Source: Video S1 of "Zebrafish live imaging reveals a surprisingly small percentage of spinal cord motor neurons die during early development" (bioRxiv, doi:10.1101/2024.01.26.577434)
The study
The authors made transgenic zebrafish, Tg(mnx1:sensor C3), whose motor neurons express a FRET sensor for caspase-3, an enzyme activated in apoptosis. They use it to study motor neuron death during normal early development.

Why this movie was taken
To follow caspase-3 status over time in individual motor neurons of a live, anaesthetised embryo embedded in agarose. No death-inducing treatment is described. Sensor C3 joins CFP to YFP through a linker that caspase-3 can cut. With 458 nm excitation, intact sensor appears green (YFP channel, 520-550 nm); cut sensor appears blue (CFP channel, 460-500 nm). The movie is a single confocal panel merging both channels. According to the paper, motor neuron cell bodies lie in the spinal cord and axons extend into the muscle. The printed clock gives developmental age, from 32 h 12 min to 32 h 45 min; 12 frames, about 3 min apart. No scale is given, and it is not stated whether frames are single planes or projections.

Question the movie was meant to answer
Does the sensor's colour change in any motor neuron during filming, and if so, when, where in the cell, and with what changes in shape?

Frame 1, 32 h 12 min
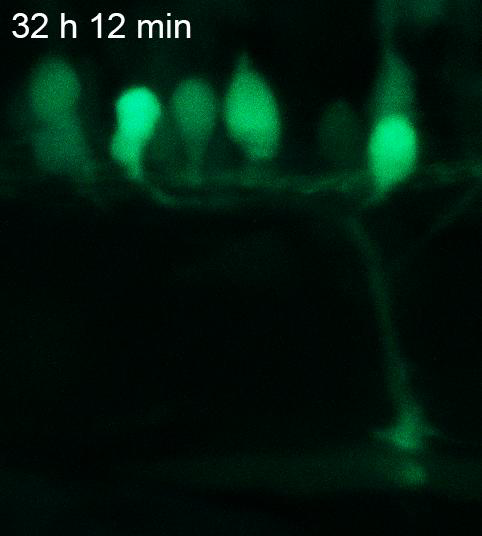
These are young spinal neurons in a living embryo that is still wiring its cord to muscle. A row of rounded or teardrop-shaped cell bodies lies in the spinal cord above a thin longitudinal tract. One axon bundle leaves the cord into the muscle territory and ends in a flared, spiky expansion, probably a growth cone or choice point. A fine oblique process from the cord joins this bundle just outside it, so the bundle probably carries axons of more than one neuron. Most labelled somata should be motor neurons, but mnx1 is also expressed in VeLD interneurons (PMC3570319), which may supply some tract fibres.

Each neuron makes the caspase-3 sensor. While the linker is whole, CFP passes its energy to YFP. In apoptosis, initiator caspases typically activate caspase-3, which would cut the linker, end the transfer and shift emission to CFP. In zebrafish one primary motor neuron, VaP, is present in about half the hemisegments, has a short ventral axon and typically dies by 36 h (PMC3922942), so unprovoked death is plausible at this age.

At 32 h 12 min no neuron has clearly switched. YFP emission dominates in every visible soma and in the axons, with similar CFP-to-YFP ratios near 0.5, so the sensor is mostly intact. The somata are smooth and the axons look continuous. Brightness differences between neighbours probably reflect expression level or focal depth; the CFP-to-YFP balance, rather than brightness, reports caspase-3 activity.

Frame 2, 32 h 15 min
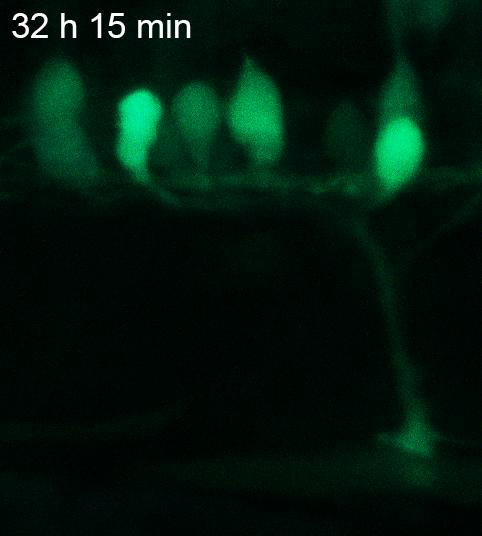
The motor neurons keep their caspase-3 sensor essentially intact over these three minutes. YFP emission still dominates in every soma, in the longitudinal tract and along the axon leaving the cord, and no cell shows a sustained shift toward CFP. None has shrunk, blebbed or broken up, so there is no sign yet of the execution phase of apoptosis. Low-level caspase activity, or upstream steps such as initiator caspase activation, could still be under way without visibly changing this merged signal.

The somata and axon moved slightly together, which fits embryo drift rather than cell migration. The process below the brightest teardrop-shaped soma is harder to follow, and the small patch beyond the axon's spiky expansion has dimmed, while faint elongated profiles, possibly muscle fibres, have come into view. A small change in focal plane probably explains all three, so the dimmer patch is not good evidence of axon retraction, although local remodelling at the tip remains possible.

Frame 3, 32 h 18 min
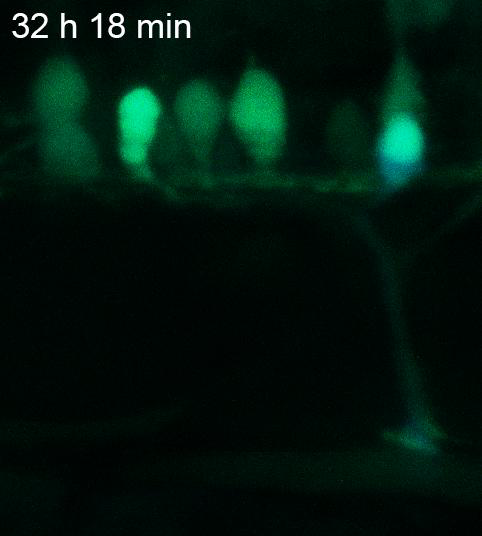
One motor neuron has switched on caspase-3, most simply, within about three minutes: in the brightest teardrop-shaped soma, above the axon's exit from the cord, CFP rises by about a quarter while YFP falls by about a fifth, so the CFP-to-YFP ratio climbs from 0.50 to 0.78. Opposite changes are what lost energy transfer should produce. Its neighbours keep nearly their earlier ratios, arguing against a detector or illumination change. In other cells, effector caspases also often fire abruptly once initiators cross a threshold.

The shift is uneven. The tapered base is most changed, with a ratio near 0.9, and a rounded upper region lags near 0.7. That region may be the nucleus, where cleavage could lag behind the cytoplasm, or an overlapping cell.

The motor axon and the centre of its terminal expansion have shifted too, mainly by losing YFP, so this axon probably belongs to the dying neuron, with active caspase or cut sensor already at its end. The small patch beyond the expansion also lost most of its YFP but little CFP, so it may be this axon's leading tip. The terminal's side arms keep the neighbours' ratio and may belong to other axons in the bundle. The soma remains smooth and the axon continuous, so sensor cleavage precedes obvious blebbing or fragmentation.

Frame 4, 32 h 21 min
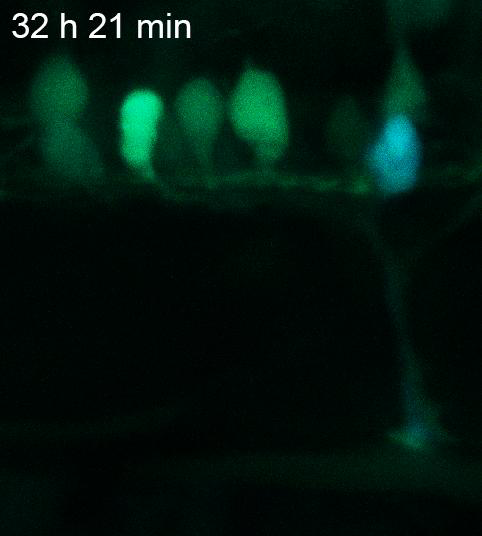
The dying motor neuron has now cut most of its sensor throughout the soma. The rounded upper region that kept strong YFP three minutes ago has become CFP-dominated, and the neighbours have not. This favours a lagging compartment of the same cell, probably the nucleus, over an overlapping healthy neuron. Either active caspase-3 entered late, or cleaved CFP fragments, small enough to pass nuclear pores, exchanged with intact sensor there.

The soma is also changing shape. Its tapered base has become blunt and broad, one flank bulges outward, and the brighter inner region looks narrower. This probably marks the start of caspase-driven cytoskeletal remodelling, with possible nuclear shrinkage, though tilt or focus could contribute. No separate blebs or fragments are visible.

The axon remains traceable, with CFP strongest near its end and YFP-rich arms persisting at the terminal. Its link to the soma is faint, so detachment cannot be judged. The tapered cell just above remains YFP-dominated, so caspase activation stays confined to one neuron.

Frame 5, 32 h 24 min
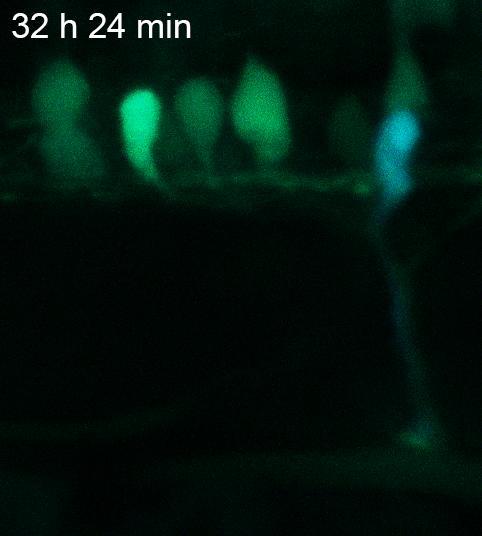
The dying motor neuron is now deforming as a whole. Its soma has gone from broad and blunt to a narrow, bent, lobed body: the flank bulge is gone, a rounded upper lobe remains, and a notch sets off a lower lobe. In other apoptotic cells, caspase-3 cleaves ROCK1, driving forceful actomyosin contraction and membrane blebbing (PMC8087448); that probably underlies this reshaping. The neighbours' outlines changed only slightly, so a focal shift alone is unlikely. The lobes remain joined, so the cell has not fragmented. The sensor's ratio no longer rises, so cleavage was probably nearly complete by 32 h 21 min.

The soma now visibly tapers into the axon leaving the cord, which supports the assignment of the axon to this cell and argues against detachment. The axon's cut sensor is redistributing. Three minutes ago CFP was strongest just short of the terminal; now the CFP-rich stretch fills the middle of the shaft, while the terminal has lost about 40% of its CFP and a third of its YFP and its spread has narrowed. The muscle profile beside it did not dim as much, so withdrawal of this axon's cytoplasm toward the cord is more likely than focus alone. Neighbouring somata remain YFP-dominated.

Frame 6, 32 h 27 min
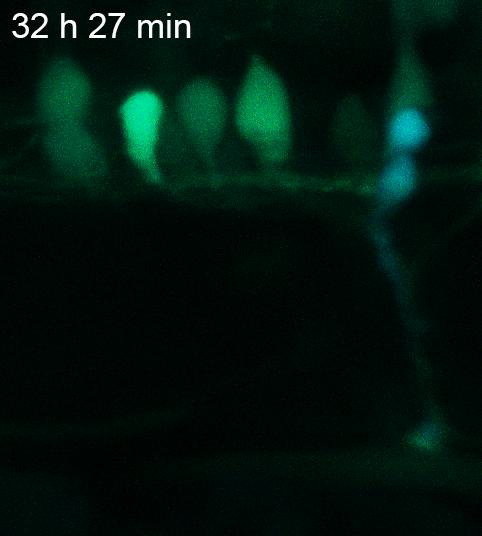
The dying motor neuron is now squeezing its soma into two lobes and drawing its axon's contents toward the cord. The notch seen three minutes ago has deepened into a narrow, dim waist between two rounded, CFP-dominated bodies; faint signal still bridges them, so complete separation cannot be claimed. Contracting cortical actomyosin, probably driven by caspase-cleaved ROCK1, would squeeze cytoplasm into such lobes, which in other apoptotic cells can become apoptotic bodies. The brighter, nearly spherical upper body probably holds the nucleus, while the lower one still tapers into the axon.

The CFP-rich stretch that filled the middle of the axon now lies in the third nearest the cord, where the axon is uneven and kinked with slight swellings. The middle of the shaft has lost more than half its CFP, and the stretch short of the terminal is back near the neighbours' ratio. Retraction of the dying axon inside a bundle that also holds a healthy axon would explain this: the oblique process joining the bundle stays YFP-dominated, and the bundle has a CFP-rich and a YFP-rich side. Sampling every three minutes cannot exclude separate local changes. The terminal is now compact, with mixed CFP and YFP signal and its arms gone, so some arms may have belonged to this neuron. Neighbouring somata stay intact and YFP-dominated.

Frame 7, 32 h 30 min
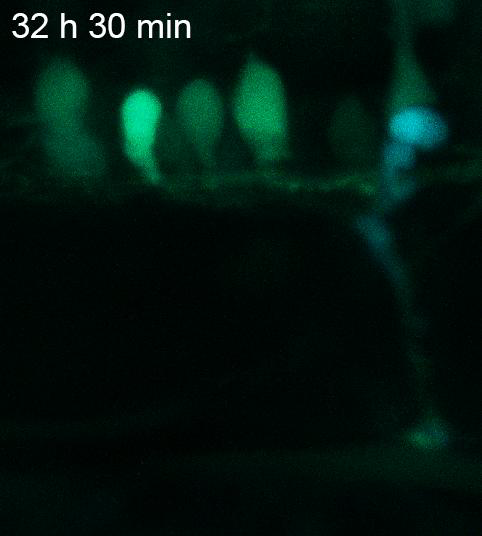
The dying motor neuron's soma is breaking into more lobes, probably by vigorous blebbing. The upper body has swollen sideways into an oval, with a bright core, probably still holding the nucleus, and a dimmer bulge on one flank, which fits cytoplasm pushed into a bleb by contracting cortical actomyosin. The single rounded lower body is gone, replaced by a small lobe under the upper body, a thin stalk and a second, fainter lobe at the level of the tract. In other apoptotic cells, blebs can form and retract within a minute or two, so frames three minutes apart probably miss whole cycles.

Just outside the cord, the axon has thickened into a CFP-rich swelling, at least twice as large as the brightest part of the axon three minutes ago. It sits where the CFP-rich stretch had arrived, while the shaft beyond stays depleted of CFP, so the swelling probably collects cytoplasm withdrawn from the axon as well as some squeezed out of the soma. A dim gap, either a constriction or an early break, separates it from the lobes. At the terminal, CFP and YFP signals lie side by side and the tip has not shrunk further. Neighbours remain smooth and YFP-dominated.

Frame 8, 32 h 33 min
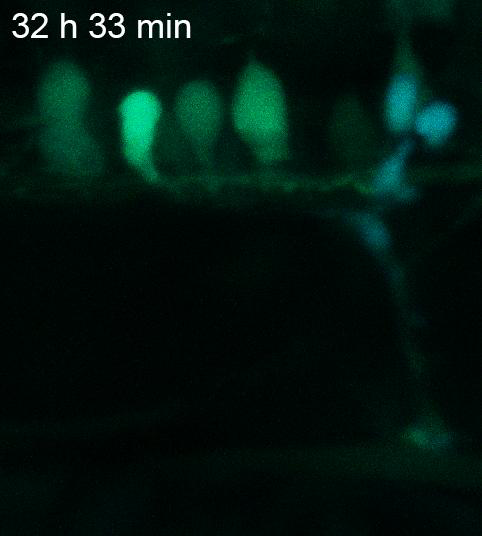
The dying motor neuron is now breaking its soma apart. The single oval upper body has become two smooth bodies of similar brightness, an elongated one pushed up against the tapered neighbour and a rounder one beside it, with only a dim junction between them. Continued actomyosin contraction probably drove this split, and the pieces may become apoptotic bodies, though thin bridges could persist. The bright core can no longer be followed into one piece, so the nucleus may have moved or fragmented; a DNA marker would be needed to tell.

The lower lobes have merged or rearranged into a wedge on the tract, its tip pointing toward the junction. A dim gap still separates it from the axon swelling, which has become brighter and more compact and now shows a thin CFP-rich side process running along the lower edge of the tract, probably a neurite or membrane tether of the same cell. The shaft beyond stays faint, with a ratio close to that of healthy neighbours near its far end, and the terminal has changed little.

The elongated body overlaps the tapered neighbour's base, but that neighbour's visible upper part stays YFP-dominated, making a second caspase activation less likely than displaced debris.

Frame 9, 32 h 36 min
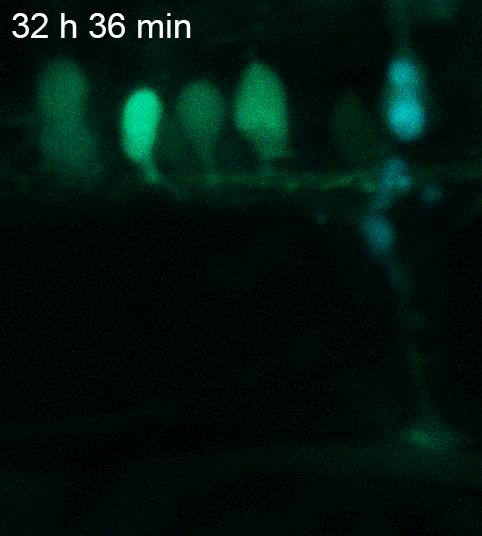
The dying motor neuron has now separated its main soma remnants from its axon, and it is shedding smaller pieces. The two large CFP-dominated bodies have regrouped into a stack, probably joined by a dim waist, and a dark gap divides them from the remnants on the tract. There the wedge has broken into small lobes, and two isolated CFP-rich spots, probably apoptotic bodies or axon fragments, lie to either side. One sits where the thin side process of the axon swelling ran three minutes ago, so that process has probably beaded.

CFP-rich signal now bridges the tract lobes and the swelling, so the earlier gap there was probably a constriction or focus effect, not a lasting break. The swelling keeps gaining CFP. The shaft beyond it is faint, and the terminal keeps about the same mixed CFP and YFP signal as before.

The stack now covers most of the tapered neighbour, with a dim halo around it. This could be overlap, engulfment or, less likely, that cell's own caspase activation; a membrane marker would help. The other somata remain intact and YFP-dominated.

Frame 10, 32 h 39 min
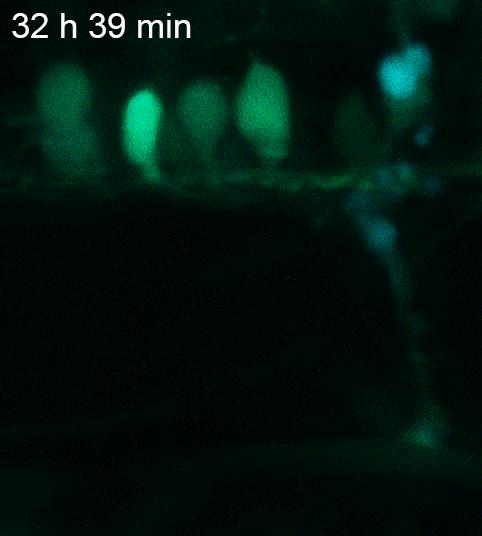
The dying motor neuron has drawn its main remnants into a compact cluster farther from the axon tract, while the pieces left behind disperse. The two-body stack is now one bright CFP-dominated body with a smaller lobe on its flank, and its lower edge has retreated from the tract by about half the original soma's length. The neighbours did not move, so this is not embryo drift. Residual contraction could do this, or an unlabelled phagocyte could be moving the remnants; microglia engulf laser-killed spinal motor neurons in somewhat older zebrafish (PMC4553390), and neural crest cells have been reported to take up dead cells, but none is visible here.

This move uncovers a tapered, YFP-dominated profile beneath the cluster, probably the neighbour the stack was hiding. Its ratio is close to that of other healthy somata, which favours simple overlap and weakens the idea that this cell had activated its own caspase-3.

A small CFP-rich fragment now lies alone between cluster and tract, and the tract remnants are fainter and more scattered. The axon swelling persists, and CFP is easier to follow into the shaft just beyond it, through redistribution or focus. The far shaft and terminal keep a mixed, YFP-leaning signal that could come from a healthy axon in the bundle, so they do not show how fast the dying axon's end is breaking down.

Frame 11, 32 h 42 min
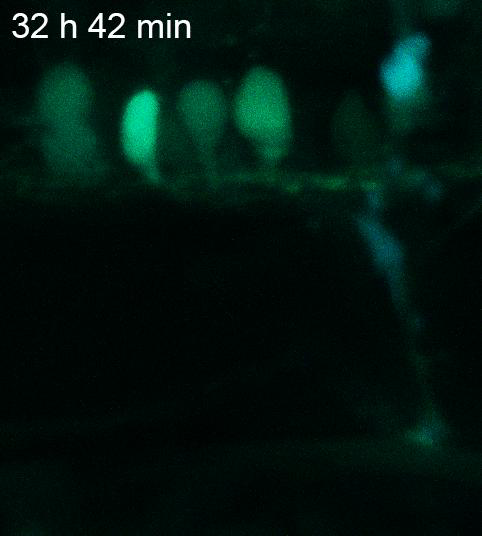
The dying motor neuron changes less violently over these three minutes: its main remnant holds together while smaller debris thins out. The CFP-dominated cluster has stayed at nearly the same height in the cord and remains compact, its flank lobe now drawn into a short extension pointing away from the tract. This slowing fits waning actomyosin contraction, though slow handling by an unlabelled phagocyte would look similar.

The lone fragment between cluster and tract is gone from its place, and only a few faint CFP spots remain along the tract. Clearance, dispersal or drift out of focus could each explain that.

The axon's rounded swelling has lengthened into a spindle whose bulk lies farther down the axon. Its peak is slightly dimmer but its total CFP is about 30% higher, so cut sensor and cytoplasm have probably entered it from the tract side and spread distally, though focus may contribute. A short CFP-rich segment still links it to the tract. The far shaft and mixed-signal terminal persist. The profile beneath the cluster stays YFP-dominated, as do the other somata, so caspase-3 activation still appears confined to one neuron.

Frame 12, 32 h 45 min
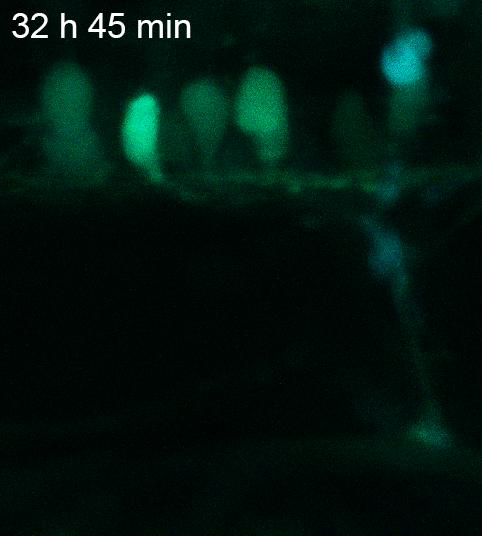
The dying motor neuron is still rounding up its remnants, and its axon is probably beading. The main CFP-dominated remnant has become a smooth sphere with a blunt side lobe and has moved slightly farther from the tract. Residual contraction or an unlabelled phagocyte could be moving it. More of the YFP-dominated profile beneath is exposed, and its ratio matches the other healthy somata, further supporting a bystander with mostly intact sensor.

The axon's spindle has rounded into a swelling whose bulk has moved still farther from the cord. The CFP-rich segment that joined it to the tract has faded, leaving a small lobe on the tract across a dim gap. Cytoskeletal loss would favour such beading, but an earlier gap here closed, so severing is unproven. The far shaft and terminal persist with a YFP-leaning signal, possibly from a surviving axon in the bundle.

Other somata remain YFP-dominated. Their ratios have crept up together, from about 0.5 to just over 0.6, through gradual loss of YFP, which fits bleaching rather than caspase activity; the dying cell jumped to 1.0 in six minutes. Only one neuron clearly activated caspase-3, about 27 minutes ago, and what became of its axon's far end is hidden by the shared bundle.

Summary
Embryonic motor neurons sit in the spinal cord and send axons into muscle, and some are removed by apoptosis. In that program, initiator caspases activate caspase-3, which here also cuts the sensor, reducing energy transfer and shifting emission from YFP to CFP.

At 32 h 12–15 min, all visible neurons were smooth and YFP-dominated (CFP-to-YFP ratio near 0.5). By 32 h 18 min, one neuron's soma had risen to 0.78, and by 32 h 21 min it reached a plateau near 1.0 and was changing shape. It narrowed and bent (32 h 24 min), pinched and lobed (32 h 27–30 min), then split into large bodies (32 h 33 min), probably through caspase-driven actomyosin contraction. By 32 h 36 min, a dark gap separated the main remnants from those on the tract. The remnants then gathered into a compact cluster farther from the tract.

In the axon, the CFP-rich signal lay near the terminal at 32 h 21 min, in mid-shaft at 32 h 24 min and near the cord at 32 h 27 min, where a swelling then formed and later shifted distally. The terminal lost about 40% of its CFP at 32 h 24 min and stayed compact. Other somata stayed intact and YFP-dominated.

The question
Yes: one motor neuron switches between 32 h 15 and 32 h 18 min. The ratio shifts in its soma and axon in the same frame, so the movie cannot show where cleavage began; a rounded upper part of the soma lags until 32 h 21 min. Sensor change precedes clear deformation (32 h 21–24 min), lobing (32 h 27–30 min) and fragmentation (32 h 33–36 min).

The movie answers timing and soma shape clearly, but location only partly, because an oblique YFP-dominated process joins the same bundle. Neighbours argue against an illumination artefact: their ratios drift only slowly and together to just over 0.6, which fits bleaching. Acid quenching of YFP could mimic cleavage; an uncleavable sensor would exclude it. In the paper's second movie another soma also switches within one 5-minute interval, but two cells cannot show how common this is.

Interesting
1. The main remnants move away from the axon tract after 32 h 33 min, past a YFP-dominated neighbour. The displacement is clear and is not embryo drift; its cause is unknown. A phagocyte may be carrying them, or residual contraction may be moving them. Labelling macrophages, neural crest and neuroepithelial membranes, and inhibiting ROCK, would separate these.

2. The rounded upper soma keeps YFP at 32 h 18 min (ratio about 0.7, against 0.9 at the base) and loses it by 32 h 21 min. The nucleus may be cleaved later than the cytoplasm. I have low to moderate confidence, from essentially one frame. Nuclear- and cytoplasm-targeted sensors with a DNA marker, imaged every few seconds, would test it.

3. The dying axon may retract inside a shared bundle. CFP-rich signal shifts toward the cord within about six minutes, and the shaft just short of the terminal returns to nearly the neighbours' ratio. Retraction is my preferred reading, with moderate confidence; local changes or focus remain possible. The short axon and the age fit VaP, a primary motor neuron that typically dies by 36 h (PMC3922942), but this is a guess. Labelling single neurons and imaging faster would test both.

